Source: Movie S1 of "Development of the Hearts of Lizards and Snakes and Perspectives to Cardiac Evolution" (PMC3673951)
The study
The authors follow the growth and shape of the heart compartments in embryos of the corn snake (Pantherophis guttatus), anole lizards and the Philippine sailfin lizard, mostly by 3D reconstruction of stained sections, and compare them with other vertebrates. They also film beating hearts of corn snake embryos.

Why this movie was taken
It is one of three views (right, ventral, left) of the heart 10 days after egg laying, out of about 60 days of incubation; the same views were filmed at 20 days. The recordings emphasise the systemic inflow to the heart and the timing of chamber contractions. This is the view from the right, in a single panel. No treatment, stain or fluorescent marker is described; the picture is in ordinary colour. Labels in the first frame mark the right atrium, sinus venosus (the systemic inflow to the right atrium), ventricle and mot (myocardial outflow tract); they are absent from the last frame. Frame interval, playback speed and scale are not given, and some frames are repeats.

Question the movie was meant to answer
Which labelled parts of the heart contract during a beat, and how are their movements related in time?

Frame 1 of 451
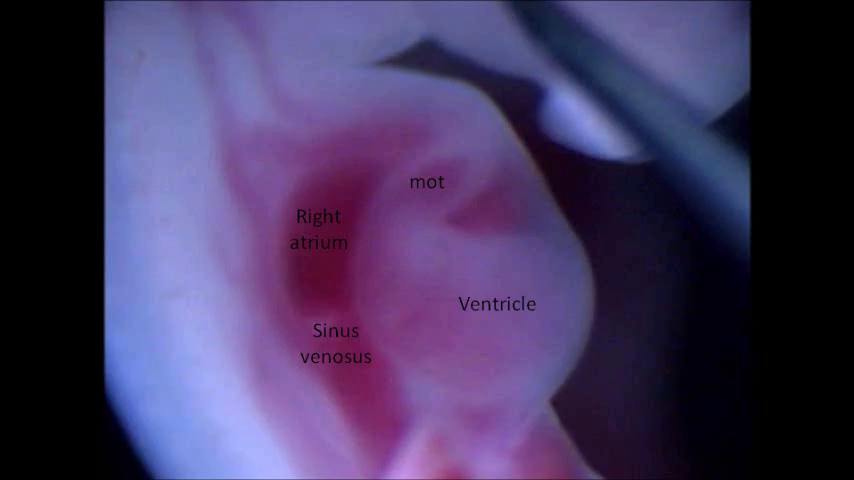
This is the heart of a corn snake embryo about a sixth of the way through incubation, seen from the right and still pumping in series. Systemic venous blood collects in the sinus venosus, passes into the right atrium, then the single ventricle, and leaves through the myocardial outflow tract (mot). In lizards and pythons the pacemaker lies at the sinuatrial junction, and excitation is delayed both there and at the atrioventricular canal, so each chamber can empty before the next contracts (PMC5532247). The outflow muscle is reached last. The film asks whether each labelled part contracts, including the sinus and outflow tract, and in what order.

Haemoglobin in the blood supplies the contrast, so a chamber darkens as it fills and pales as it empties, though wall thickness also matters. Here the right atrium is deeply blood-filled and continuous with a narrower, paler column of blood in the sinus venosus, while the ventricle is pale. That fits an atrium loaded before its own contraction and a ventricle holding little blood, between the end of ejection and the next atrial contraction. A thick, spongy ventricular wall could also mask its blood. A blood-filled wedge beside the outflow tract lies where the authors label the left atrium in their ventral view of this stage. One frame cannot establish contraction or direction of flow.

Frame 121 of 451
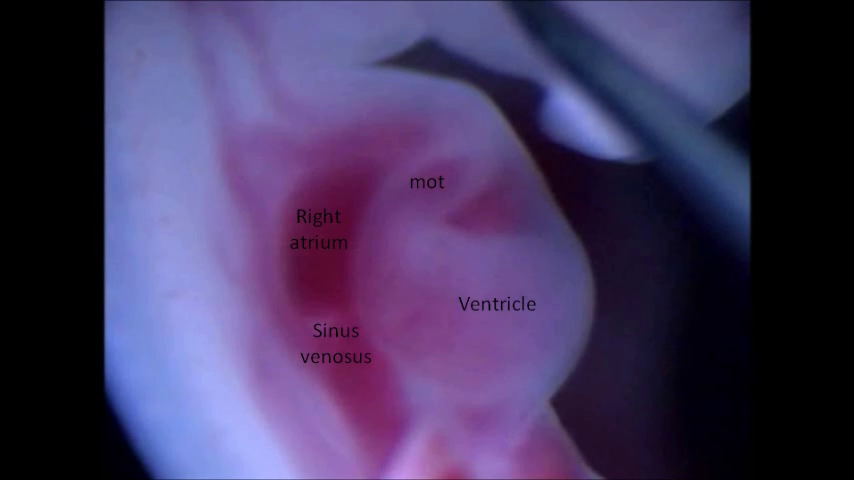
The heart shows no beat in this stretch. The right atrium and sinus venosus keep exactly the same blood load, the ventricle stays pale, and the wedge of blood beside the outflow tract keeps its shape. A living embryonic heart could rest between beats, but even then venous return should keep slowly filling the sinus and atrium, and here neither swells nor darkens. One labelled image is being held.

The stillness is therefore not evidence of a long diastolic pause, a slow pacemaker or a conduction block, and these frames should not be counted toward the length of the cycle. What remains is a single phase to use as a reference: atrium full, sinus narrower and paler, ventricle pale. If the atrium does contract next, it should pale and shrink while the ventricle darkens, which would also test whether the ventricle's pallor means little blood or just a thick wall.

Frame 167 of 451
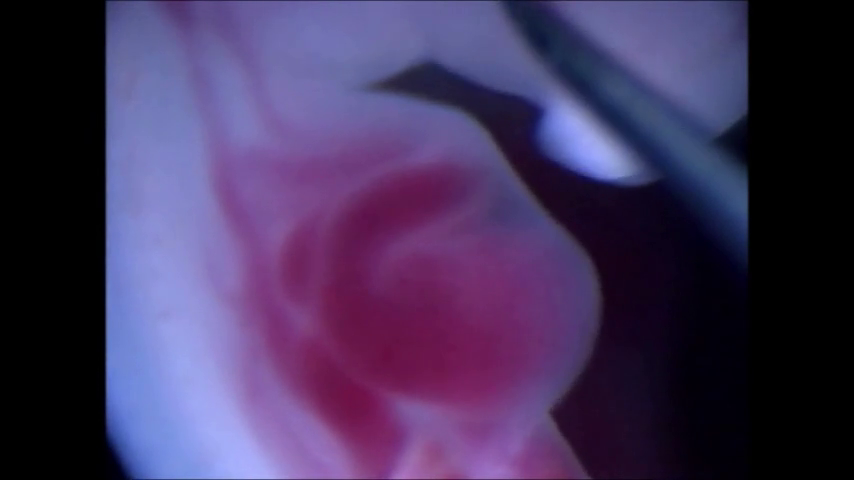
The right atrium has emptied into a relaxed ventricle. It shrinks from a large, blood-dark chamber to a small paler sliver as the ventricle swells and darkens, most strongly on the side nearest the atrium. Atrial contraction probably drives this, perhaps helped by ventricular recoil; the bulging ventricle may also hide some of the atrium. The filling shows that the ventricle's earlier pallor meant little blood, not a thick wall masking it.

The outflow tract fills with the ventricle into one continuous curved lumen, so it is being passively distended before ejection and no closed barrier is evident between them. The wedge beside it vanishes together with the atrium's blood, as expected of the left atrium, although the swelling tract may cover part of it.

The sinus venosus does the opposite. It is narrow and pale while the atrium is still full, then widens by about half and darkens as the atrium empties, behind a pale constriction at their junction. A sinus that has emptied beforehand and now refills would look like this, and the constriction fits a sinuatrial valve limiting backflow. Because the sinus is already narrow when motion begins, its own contraction is not yet demonstrated.

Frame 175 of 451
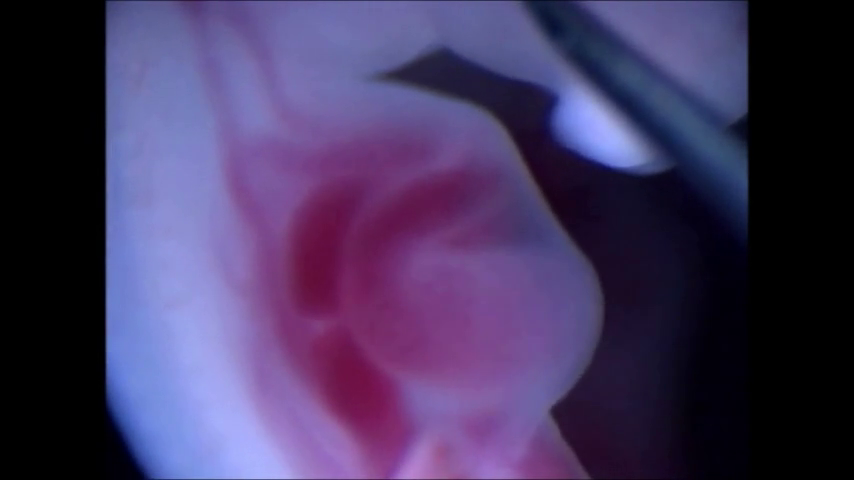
The ventricle has gone into systole and is ejecting while the right atrium refills. Its blood-dark interior pales steadily, much more than its outline shrinks, as expected if contraction squeezes blood from between the trabeculae of a spongy wall. Blood lingers longest on the side leading into the outflow tract. That tract stays filled, though somewhat slimmer and paler, so it is still carrying blood and its own contraction would come later, if it occurs.

The right atrium darkens and lengthens as the ventricle pales, so the two chambers now move in opposite phase. Atrial relaxation probably draws in sinus blood, perhaps aided by ventricular shrinkage within the pericardium. Some of the gain may be uncovering, and backflow from the ventricle cannot be excluded. The sinus venosus remains full, either because veins replenish it or because little has left; its contraction remains unproven. The wedge beside the outflow tract faintly returns after the right atrium has begun to fill, as expected of the left atrium.

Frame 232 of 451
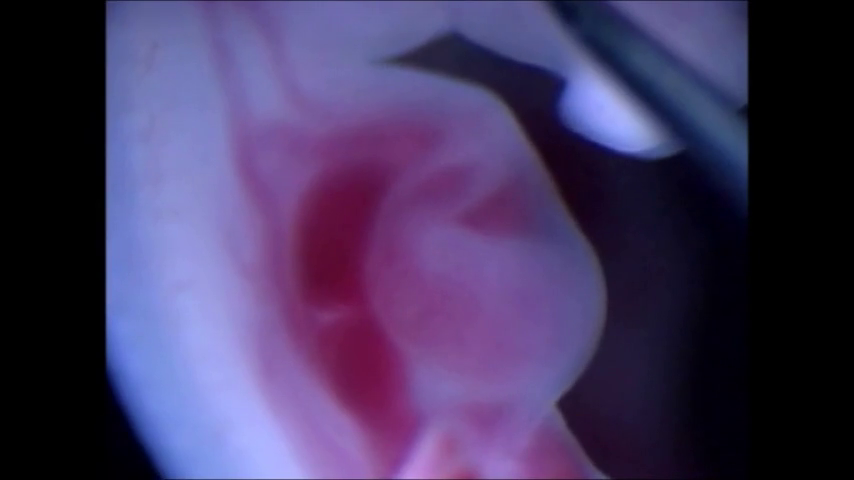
The heart completes another beat, and the sinus venosus now gives its first filmed sign of contracting. With the right atrium full and the ventricle still small and pale, the sinus narrows by about a third and pales. Some eight frames later the atrium shrinks and the sinus widens and darkens again. The ventricle has not swollen when the sinus narrows, so overlap cannot explain it. The sinus probably contracts first and tops up the atrium, although passive drainage remains possible. The pale sinuatrial constriction thins as this happens, leaving blood nearly continuous across it, consistent with an open inlet.

The outflow tract behaves as the last contracting segment. In both ejections the ventricle is already pale while the tract still holds blood; the tract then narrows to a slim remnant as the atrium refills. The outflow muscle probably contracts after the ventricle, slowly enough to limit backflow before mature valves form, although elastic recoil could contribute.

Between the ejections, the right atrium shrinks as ventricle and tract refill, repeating the earlier order. A beat spans a little over 40 frames. The ventricle regains slight colour while the atrium is still full, hinting at some filling by relaxation. The wedge empties with the right atrium and refills after it, as expected of the left atrium.

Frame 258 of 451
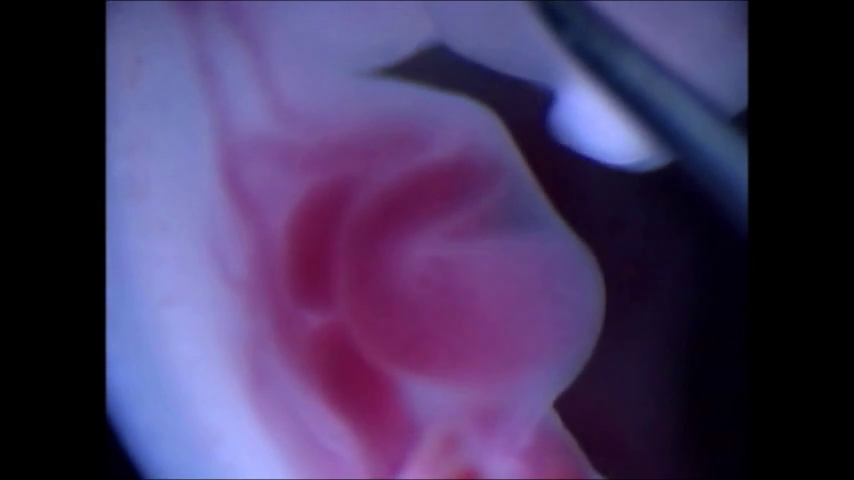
The heart runs through another cycle, and the sinus venosus again empties first. While the right atrium is still full and the ventricle small and pale, the sinus narrows and pales. Only then does the atrium shrink, as the sinus darkens again. The same order in two beats, each time before the ventricle has swollen, makes chance overlap unlikely. The sinus probably contracts first, topping up the atrium, although passive drainage remains possible. Its rapid refilling during atrial emptying could come from venous return, some backflow, or both.

The wedge, probably the left atrium, collapses with the right atrium as the ventricle fills, so the two atria are activated nearly together. The ventricle and outflow tract then distend as one curved lumen. By the end the ventricle is paling, first away from the outflow tract, while the tract stays full and the atrium begins refilling. The supported order is sinus, atria, ventricle, with the outflow tract yet to empty in this beat.

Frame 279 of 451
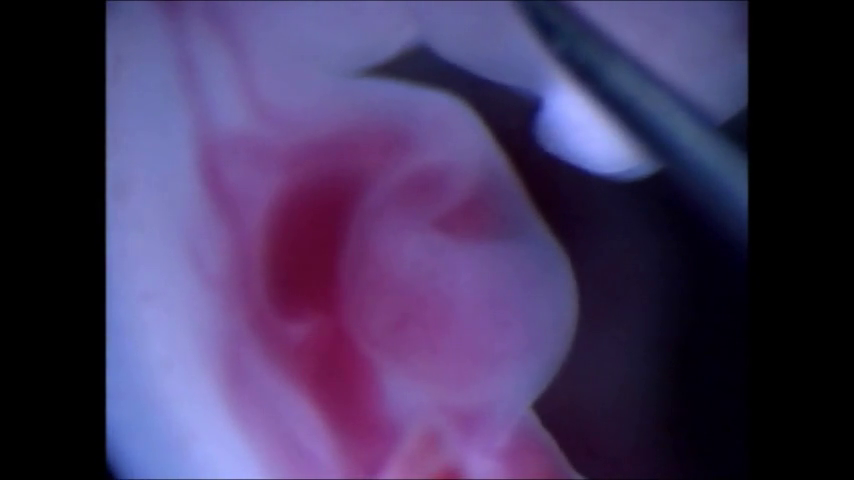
The heart finishes this ejection and reloads its inflow side, with the outflow tract again emptying last. The ventricle is largely pale while the tract still holds a curved band of blood. That band then thins from the ventricular end, leaving a small remnant farther downstream. This directional emptying favours a slow wave of contraction along the outflow muscle over simple elastic recoil, and would help keep ejected blood from returning.

Meanwhile the right atrium swells steadily to its fullest, and the wedge refills alongside it, again behaving like a left atrium. The sinus venosus stays full through most of this filling, so venous return probably replaces what it passes on. Only at the end does it pale and narrow, with blood continuous into the full atrium. This resembles the presystolic emptying of the previous beat and strengthens the case for sinus contraction, though the embryo also shifts here and passive drainage remains possible. The ventricle regains faint colour near the atrium, probably early filling during relaxation.

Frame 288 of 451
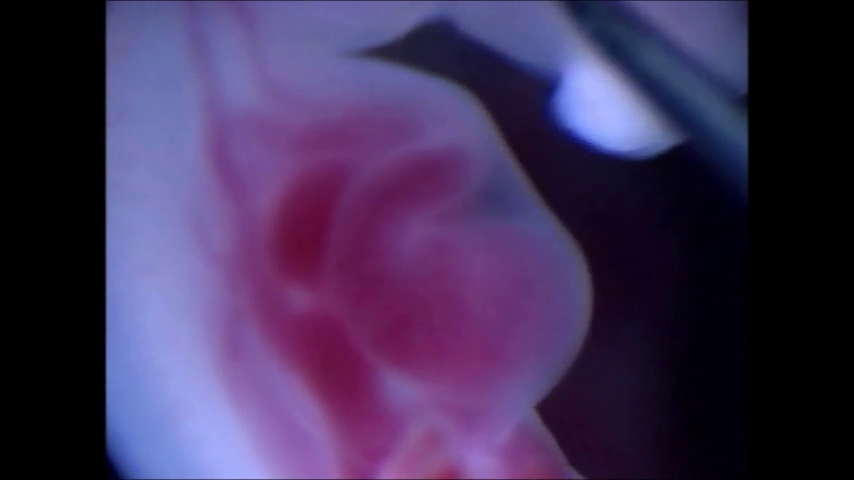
The atria contract and load the ventricle, after a short pause in which the sinus venosus stays narrow and pale while the right atrium remains full. The sinus has now emptied ahead of the atrium in three consecutive beats. Its sustained narrowing against a full atrium fits active contraction better than passive drainage, though pressure was not measured. The pause probably includes a conduction delay between sinus and atrial muscle, as recorded electrically in lizards and pythons (PMC5532247).

Atrial emptying is then abrupt. The right atrium shortens and narrows, the wedge disappears with it, and the ventricle darkens, most strongly beside the atrium. The outflow tract distends almost at once into a curved lumen continuous with the ventricle, so it is again filled before ventricular ejection.

The sinus widens and darkens as the atrium empties, while the pale sinuatrial constriction becomes more complete. Probably the inlet narrows or its valve closes, limiting backflow, while venous return refills the relaxing sinus; a small leak remains possible.

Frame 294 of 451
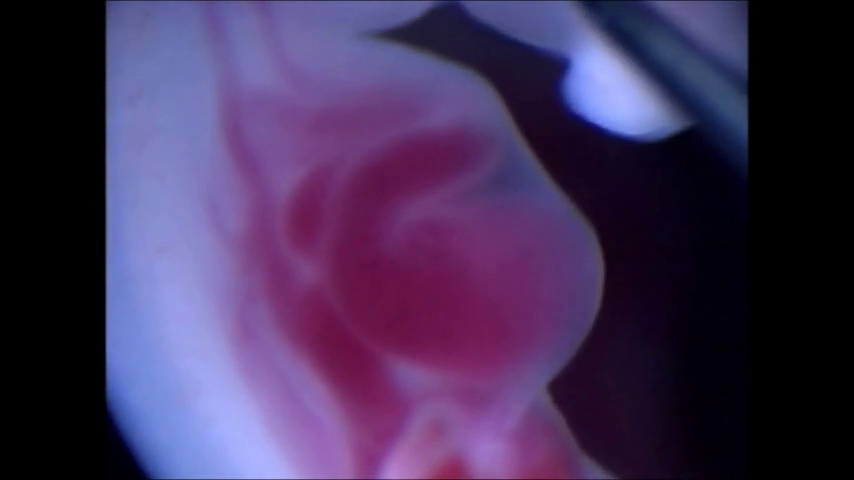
The atria finish emptying and bring the ventricle to its end-diastolic load. The right atrium shrinks to a small crescent while the ventricle keeps darkening and rounding, quickly at first and then more slowly, as expected when atrial shortening nears its limit. Blood is densest beside the atrium and along the path to the outflow tract, while the opposite, ventral side stays paler. Inflow probably reaches the intertrabecular spaces there last, or fills them less.

The outflow tract widens and darkens in step with the ventricle, before any ventricular paling. It is therefore relaxed and compliant at this phase, and atrial contraction primes both segments. A pale rim outlines its lumen, probably muscle with cardiac jelly, the matrix that helps close the lumen during contraction in other vertebrate embryos.

The sinus venosus stays full behind the persistent sinuatrial constriction, so little backflow is evident. Ventricular systole has not visibly begun, consistent with atrioventricular delay.

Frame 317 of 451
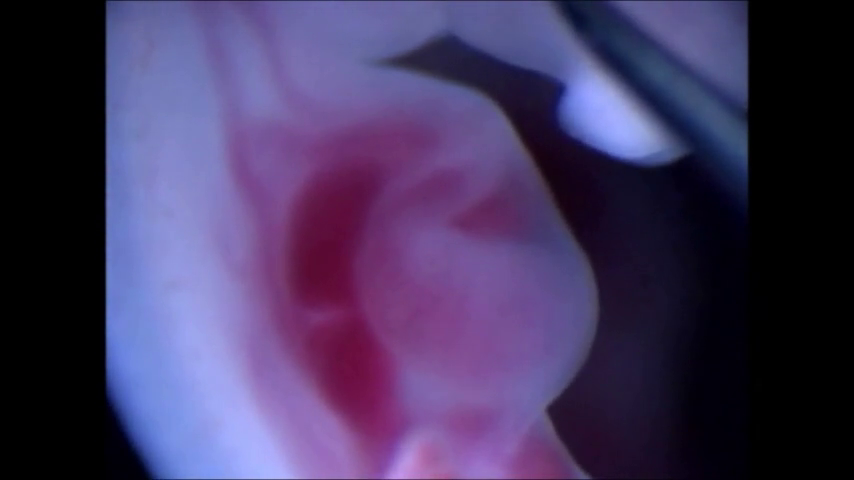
The ventricle ejects after a brief hold at full load, consistent with atrioventricular delay. Its blood then clears quickly, with far more paling than shrinkage, while the outflow tract is still distended. The tract empties more slowly and later, thinning to a short remnant downstream, so the ventricle-then-outflow lag recurs in this beat. The vessels beyond the tract darken somewhat, probably the aortic arches receiving the stroke, although movement of overlying tissue could contribute.

The right atrium refills throughout ejection, and the wedge returns a few frames after it has begun. The wedge may be partly uncovered as the tract slims, but its growing density also suggests real filling of a left atrium that visibly lags the right. The sinus venosus stays full, so venous return keeps pace with what it gives up, and its presystolic contraction has not yet come. The sinuatrial constriction thins to a narrow line, probably valve leaflets parting. Faint blood reappears in the ventricle near the atrium while the atrium is still filling, again suggesting early filling as the ventricle relaxes.

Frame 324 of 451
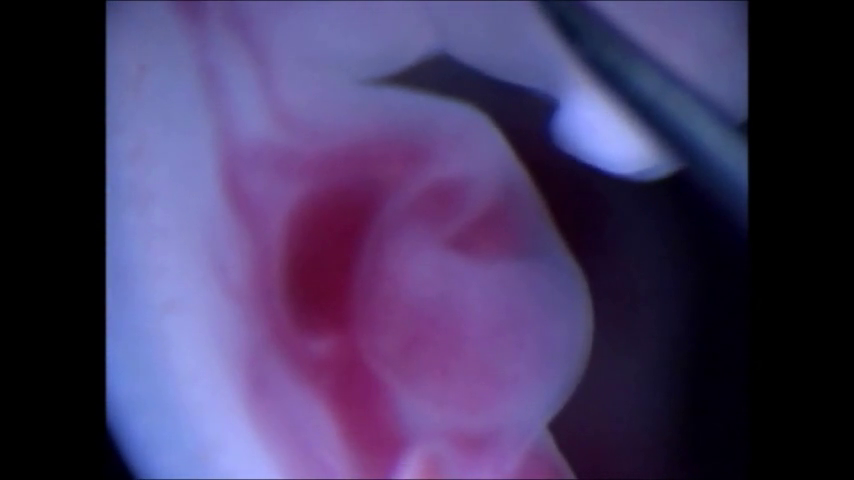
The sinus venosus contracts ahead of the right atrium for a fourth consecutive beat. It narrows and pales over a few frames, its outer wall moving inward, against the slight drift of the whole embryo. The ventricle stays small and pale, so it is not simply covering the sinus. Active contraction is therefore the best explanation, though pressure was not measured.

The right atrium remains fully loaded and has not begun to shorten, so the sinus probably tops up an already stretched chamber. The pale bar at the sinuatrial junction shrinks to a spot on one side, leaving blood continuous across the rest. The inlet is thus probably open as the sinus empties, although some blood could also return to the veins.

The ventricle holds only faint blood, the outflow tract keeps its short remnant, and the wedge stays filled, as expected for a left atrium that has not contracted. The heart is in late diastole, just before atrial contraction.

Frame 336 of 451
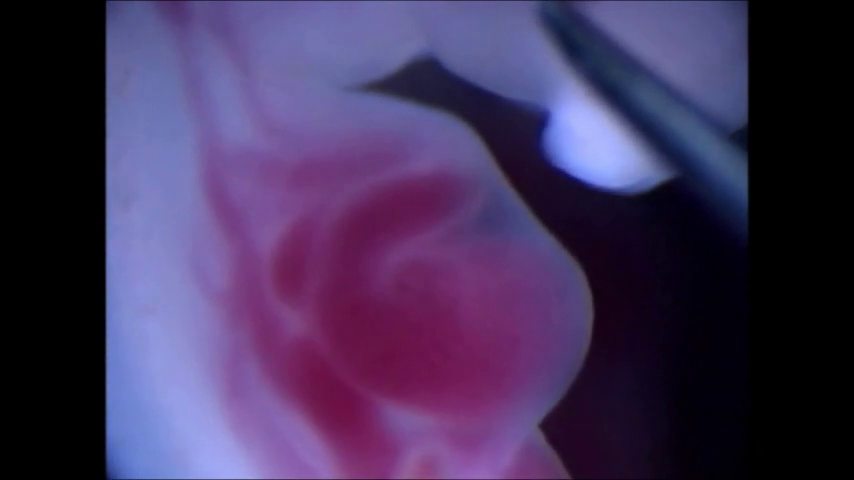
The atria now contract and load the ventricle, completing the sinus-then-atrium sequence for a fourth beat. The right atrium stays nearly full for a few frames after the sinus venosus has narrowed, probably a sinuatrial conduction delay. It then shortens quickly to a crescent as the ventricle darkens and rounds, with the change slowing near the end. The outflow tract fills with the ventricle, still relaxed.

The wedge begins to shrink before the outflow tract distends, and its former place becomes blood-free rather than covered by the tract. That favours real emptying in step with the right atrium, as expected of a left atrium, over simple concealment.

The sinus darkens and widens again while the pale sinuatrial constriction broadens, consistent with refilling behind a narrowed inlet. Venous return probably supplies much of the refill, though some backflow is possible.

Ventricular ejection has not begun.

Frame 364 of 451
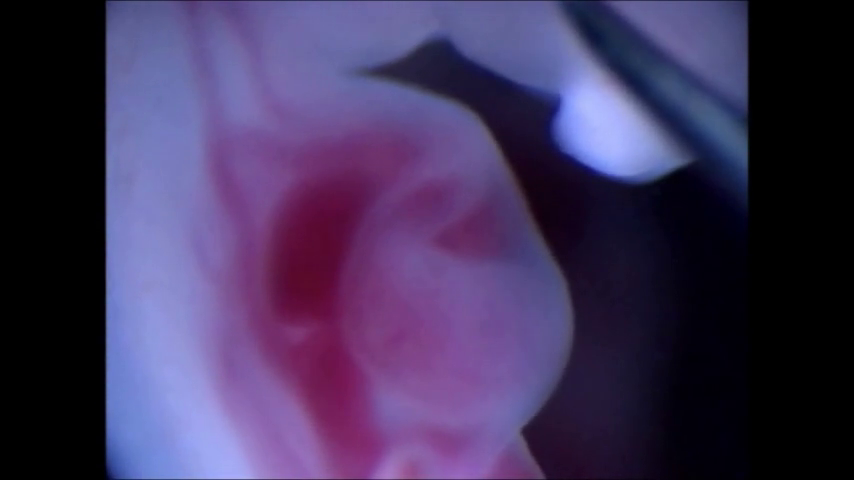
The ventricle ejects and the heart returns to late diastole, where the sinus venosus appears to start a fifth beat. The right atrium begins to widen while the ventricle is still almost fully loaded, so atrial relaxation and venous inflow probably start its refilling. Ventricular shrinkage could help only later, and slight backflow from the ventricle cannot be excluded.

The ventricle then clears rapidly while the outflow tract stays distended. The tract narrows afterward to a short remnant, repeating the delayed outflow contraction. The wedge fills after the right atrium has begun to, as expected of a left atrium, and faint blood returns to the ventricle, probably by early filling.

The sinus stays full until the atrium is near its fullest, then narrows and pales. This comes a little over 40 frames after its previous narrowing, suggesting a steady rhythm led from the inflow end, although the embryo shifts slightly here. Atrial contraction has not yet followed.

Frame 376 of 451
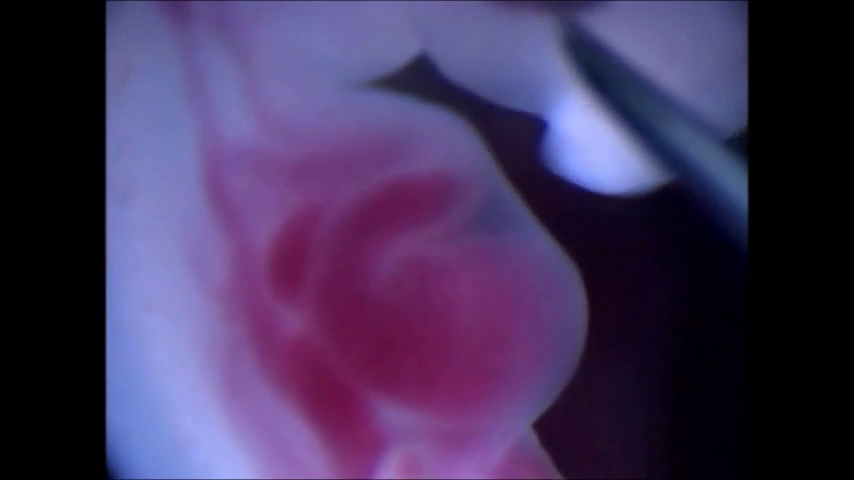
The atria contract and load the ventricle, completing the sinus-then-atrium order for a fifth consecutive beat. The sinus venosus stays narrow while the right atrium remains almost fully stretched, again consistent with a sinuatrial delay. The right atrium then collapses to a crescent, quickly at first and more slowly near the end, as the ventricle swells and darkens. The wedge disappears with it, leaving a clear, blood-free space that further supports its emptying as a left atrium.

The outflow tract adds a detail: its remnant becomes rounder and darker while the atria are still full, before the main filling of the ventricle. Its muscle is probably relaxing and taking in a little blood, either from the ventricle or back from the arches. Atrial contraction then distends it into a long curved lumen.

The sinus darkens and widens behind a broadening sinuatrial constriction, consistent with venous refilling and limited backflow. Ventricular ejection has not visibly begun.

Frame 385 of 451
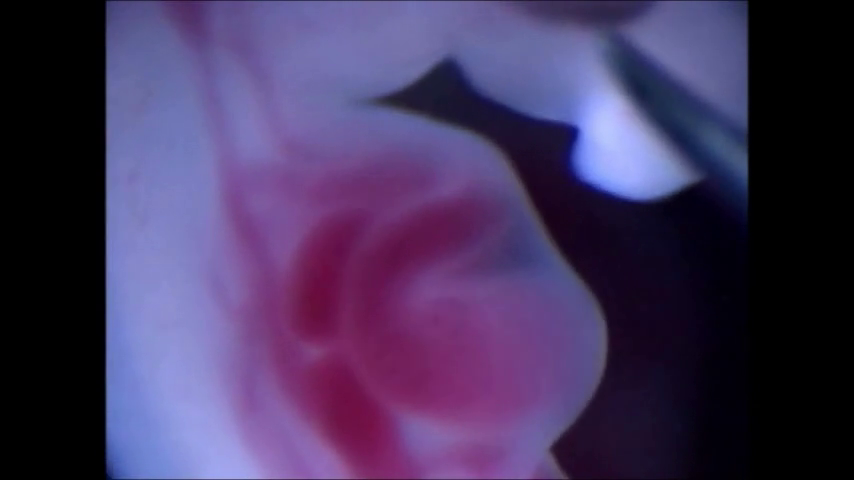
The ventricle passes from full load into systole, after a short hold in which it stays round and blood-dark, again consistent with atrioventricular delay. Its blood then thins noticeably over the last few frames, most clearly on the ventral side, and remains denser along the path into the outflow tract. The outline shrinks little, as expected if spongy muscle is squeezing out its intertrabecular blood. The outflow tract stays long and distended, so it is carrying the stroke and its own contraction has yet to come.

The right atrium begins lengthening and widening just before the ventricle clearly pales, again favouring atrial relaxation and venous inflow over suction from ventricular shrinkage. The sinus venosus remains full while the pale sinuatrial bar thins, probably as the inlet reopens.

The space left by the wedge is still clear although the right atrium is refilling, so the left atrium, if that is the wedge, again takes on visible blood later than the right.

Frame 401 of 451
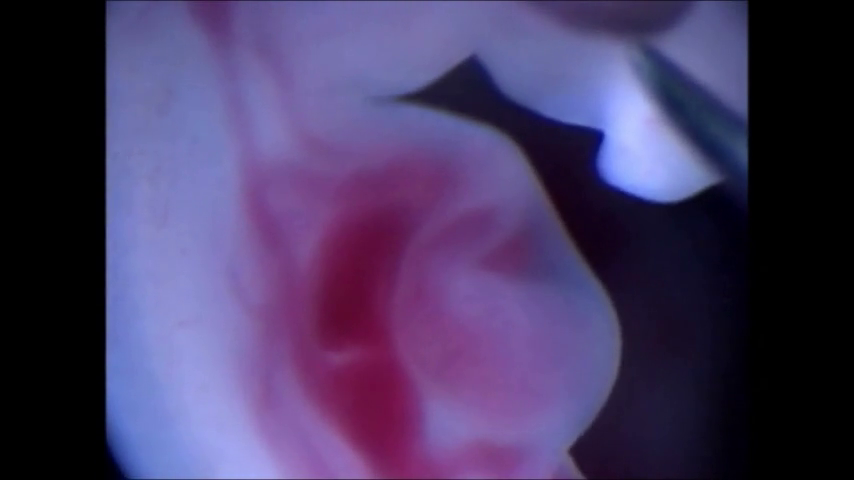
The ventricle completes its ejection and the outflow tract then empties, so the ventricle-before-outflow order holds for another beat. Most ventricular blood clears in the first half of the interval, while the tract is still a thick curved band. The tract then thins and pales first at its ventricular end, leaving a short remnant downstream, consistent with a slow contraction wave along its muscle that clears the lumen toward the arches.

The right atrium fills steadily to a long, blood-dark chamber. The wedge reappears faintly once atrial refilling is under way, then darkens. Blood enters a space that was clear and not covered by the tract, so this is real filling, probably of a left atrium lagging slightly behind the right.

The sinus venosus stays broad and full, with the sinuatrial bar reduced to a thin, incomplete line and blood continuous beside it. Venous return probably flows through an open inlet here. The sinus has not yet contracted for the next beat.

